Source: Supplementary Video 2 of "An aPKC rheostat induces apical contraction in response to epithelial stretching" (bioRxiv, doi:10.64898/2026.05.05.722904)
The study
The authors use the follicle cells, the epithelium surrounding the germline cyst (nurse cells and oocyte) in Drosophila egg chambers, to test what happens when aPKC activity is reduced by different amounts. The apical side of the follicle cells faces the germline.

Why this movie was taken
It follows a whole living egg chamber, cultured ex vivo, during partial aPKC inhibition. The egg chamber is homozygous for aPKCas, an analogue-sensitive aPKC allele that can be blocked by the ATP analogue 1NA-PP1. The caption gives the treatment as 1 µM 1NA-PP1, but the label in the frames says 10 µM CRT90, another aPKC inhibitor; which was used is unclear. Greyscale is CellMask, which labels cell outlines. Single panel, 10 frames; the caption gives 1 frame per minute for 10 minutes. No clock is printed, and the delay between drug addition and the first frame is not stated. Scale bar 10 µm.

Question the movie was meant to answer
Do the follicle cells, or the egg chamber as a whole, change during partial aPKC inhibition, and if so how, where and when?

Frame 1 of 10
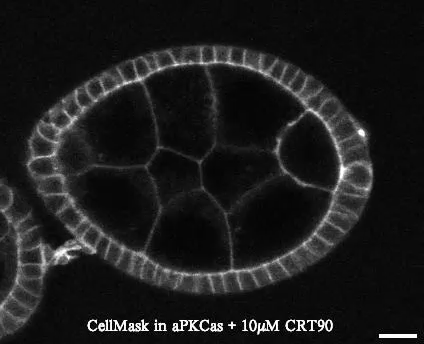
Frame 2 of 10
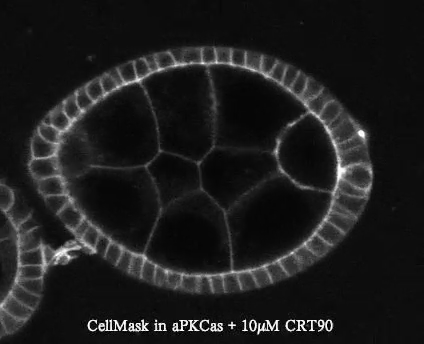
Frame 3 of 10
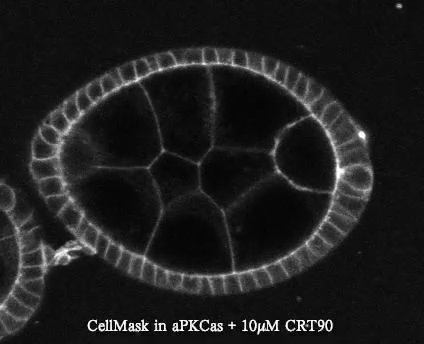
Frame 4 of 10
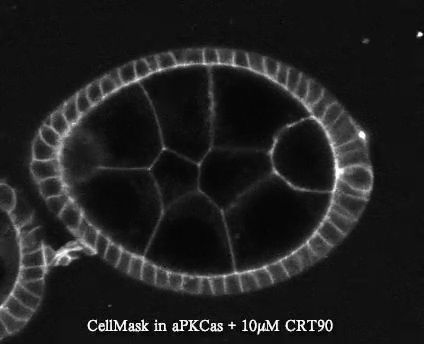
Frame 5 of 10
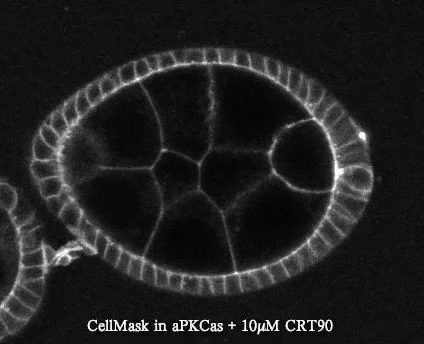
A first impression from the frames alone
Apical surfaces gather toward both poles while the flank stretches, so follicle cells shear instead of constricting evenly. Seen: lateral membranes beside the poles start nearly upright and end tilted with apical ends toward the nearer pole (about 40° on the posterior flank opposite the stalk, per the notes). Cells at the poles get taller, and the mid-flank apical surface on that side lengthens. Established: in other work, blocking analogue-sensitive aPKC makes egg chambers constrict within minutes. Inference: all follicle cells may raise apical tension when aPKC is weakened, but the poles win and drag the flank apical network, so a uniform drug treatment gives a regional outcome. The background does not predict regional dominance, and whole-chamber drift cannot produce opposite leans on either side of a pole.

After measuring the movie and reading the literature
Follicle-cell apices gather at both poles, stretching flanks
In one fly egg chamber treated to weaken the polarity kinase aPKC, the inner faces of the surrounding cells did not shrink evenly: they drew together at the two ends and lengthened along the sides, so cells in between leaned towards the nearer end.

What is untested comes first: there is no vehicle movie, no tension measurement, and no chamber in which lean and myosin are seen together. The geometry is seen in one chamber; its cause is inferred.

In that chamber the response to aPKC inhibition is regional. After straightening the epithelium along one basal contour, lateral membranes lean progressively with apical ends towards the nearer pole, in 4 of 4 quadrants: +17 to +39, -18 to -53, +11 to +38 and -15 to -30 degrees, with signs reversing across each pole. All 29 of 29 tracked positions with relative displacement above 2 px point to the nearer pole. Apical arcs shorten about 15% at both poles and lengthen 13% and 7% on the flanks, while basal arcs change by 0 to 6%. So the first reader's observation holds, and on both flanks. The height claim is clear only at the anterior pole, where apices also become partly en face.

Whole-frame drift is under 2 px, and the same membranes persist. Some basal sliding occurs at the upper posterior, but lean remains after subtracting it. A second lean routine agrees in the upper quadrants and is weak or unusable in the lower ones. I judge an optical artefact unlikely, though amplitudes depend on the section.

Why poles? A rough estimate says passive rounding would move apical points the other way. In Movie S3, another chamber under CRT90, apical myosin nearly doubles at the posterior, rises moderately at the anterior and by about a tenth on the mid-flanks; posterior/flank ratio 1.20 to 2.41. Fig 4C' looks compatible by eye. This favours stronger polar contraction dragging the flanks. Against it, finer sectors show the upper flank also rising 1.3-1.9 fold and a patchy anterior, and the posterior rise largely matches the oocyte contact, so the germline, which also carries the marker, may contribute. Fig 5C shows roughly even apical Rok at 30 minutes. Oocyte contraction alone cannot explain the equal anterior shortening.

The preprint reports rounding, apical myosin and stretching of non-contracting clones by neighbours, but I found no statement about pole-flank differences or leaning under uniform inhibition. Yurt-driven apical constriction is known (PMC8282337). The cited optogenetic study could not be found. What remains new is a pole-flank imbalance in a single chamber. Decisive tests: vehicle controls, several chambers in 3D, follicle-only myosin, and laser cuts at pole and flank. Dependence on JAK-STAT is speculation.

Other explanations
1. Uniform tension acting on regional differences in curvature, cell height or stiffness: about 25%. For: tension unmeasured, Rok looks even in Fig 5C, upper flank myosin also rises in finer sectors. Against: simple rounding predicts the opposite tangential motion (rough estimate).
2. Oocyte cortex contraction as sole cause: about 10%. For: contact chord shortens and the S3 bright sector matches the contact. Against: the anterior pole has no oocyte and its apical arc shortens equally, -14.9%.
3. Section tilt, focus drift or roll: about 5-10%. For: anterior apices go en face, the upper-posterior basal side slides about 10 px, upper-flank basal arc changes +5.8%. Against: the same membranes are followed throughout, lean remains after basal motion is subtracted, and signs are mirror-symmetric.
4. Culture, dye or mounting effect unrelated to the drug: about 5-10%. Untested without vehicle. Neighbour-chamber brightness in S3 ends where it started (143 to 141, though reaching 170 midway), so a lasting gain change does not explain the myosin rise.

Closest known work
Nearest opened: the source preprint, same treatment and constriction, with stretching of mutant clones by contracting neighbours; new is only that in one uniformly treated chamber the imbalance runs pole versus flank and tilts cells. PMC8282337 (opened by keyword): Yurt raises apical myosin and drives apical constriction, including follicle cells, opposed by aPKC; no pole-flank pattern in passages read. PMC10883949 (opened by keyword): JAK-STAT posterior follicle cells keep tight oocyte contact, linked to oocyte-cortex myosin; supports rival 2 as a possibility; no aPKC inhibition in passages read. PMC9148979 (abstract only): contracting amnioserosa stretches adjacent epidermis, the same general mechanics. PMC7954791 (abstract only): MAGIs regulate aPKC to distribute tension evenly in an epithelial sheet. The optogenetic aPKC study cited as ref 28 was not found by targeted searches and may contain regional data.

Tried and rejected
The first contours cut the anterior basal edge and were replaced. The lean metric is unreliable at arc bins 0, 360 and 870, in the lower-anterior quadrant of the second routine and throughout S6, so S6 counts neither way. Anterior tracking correlation dips to 0.39-0.47 at arc 520 and 460. S3 per-sector values are patchy and the contour may leave the cortex in places; they weaken the clean pole-flank contrast of a check and are reported as such. In S3 the narrowing of oocyte contact is mostly one-sided: lower edge 38 to 28 deg, upper -22 to -23.

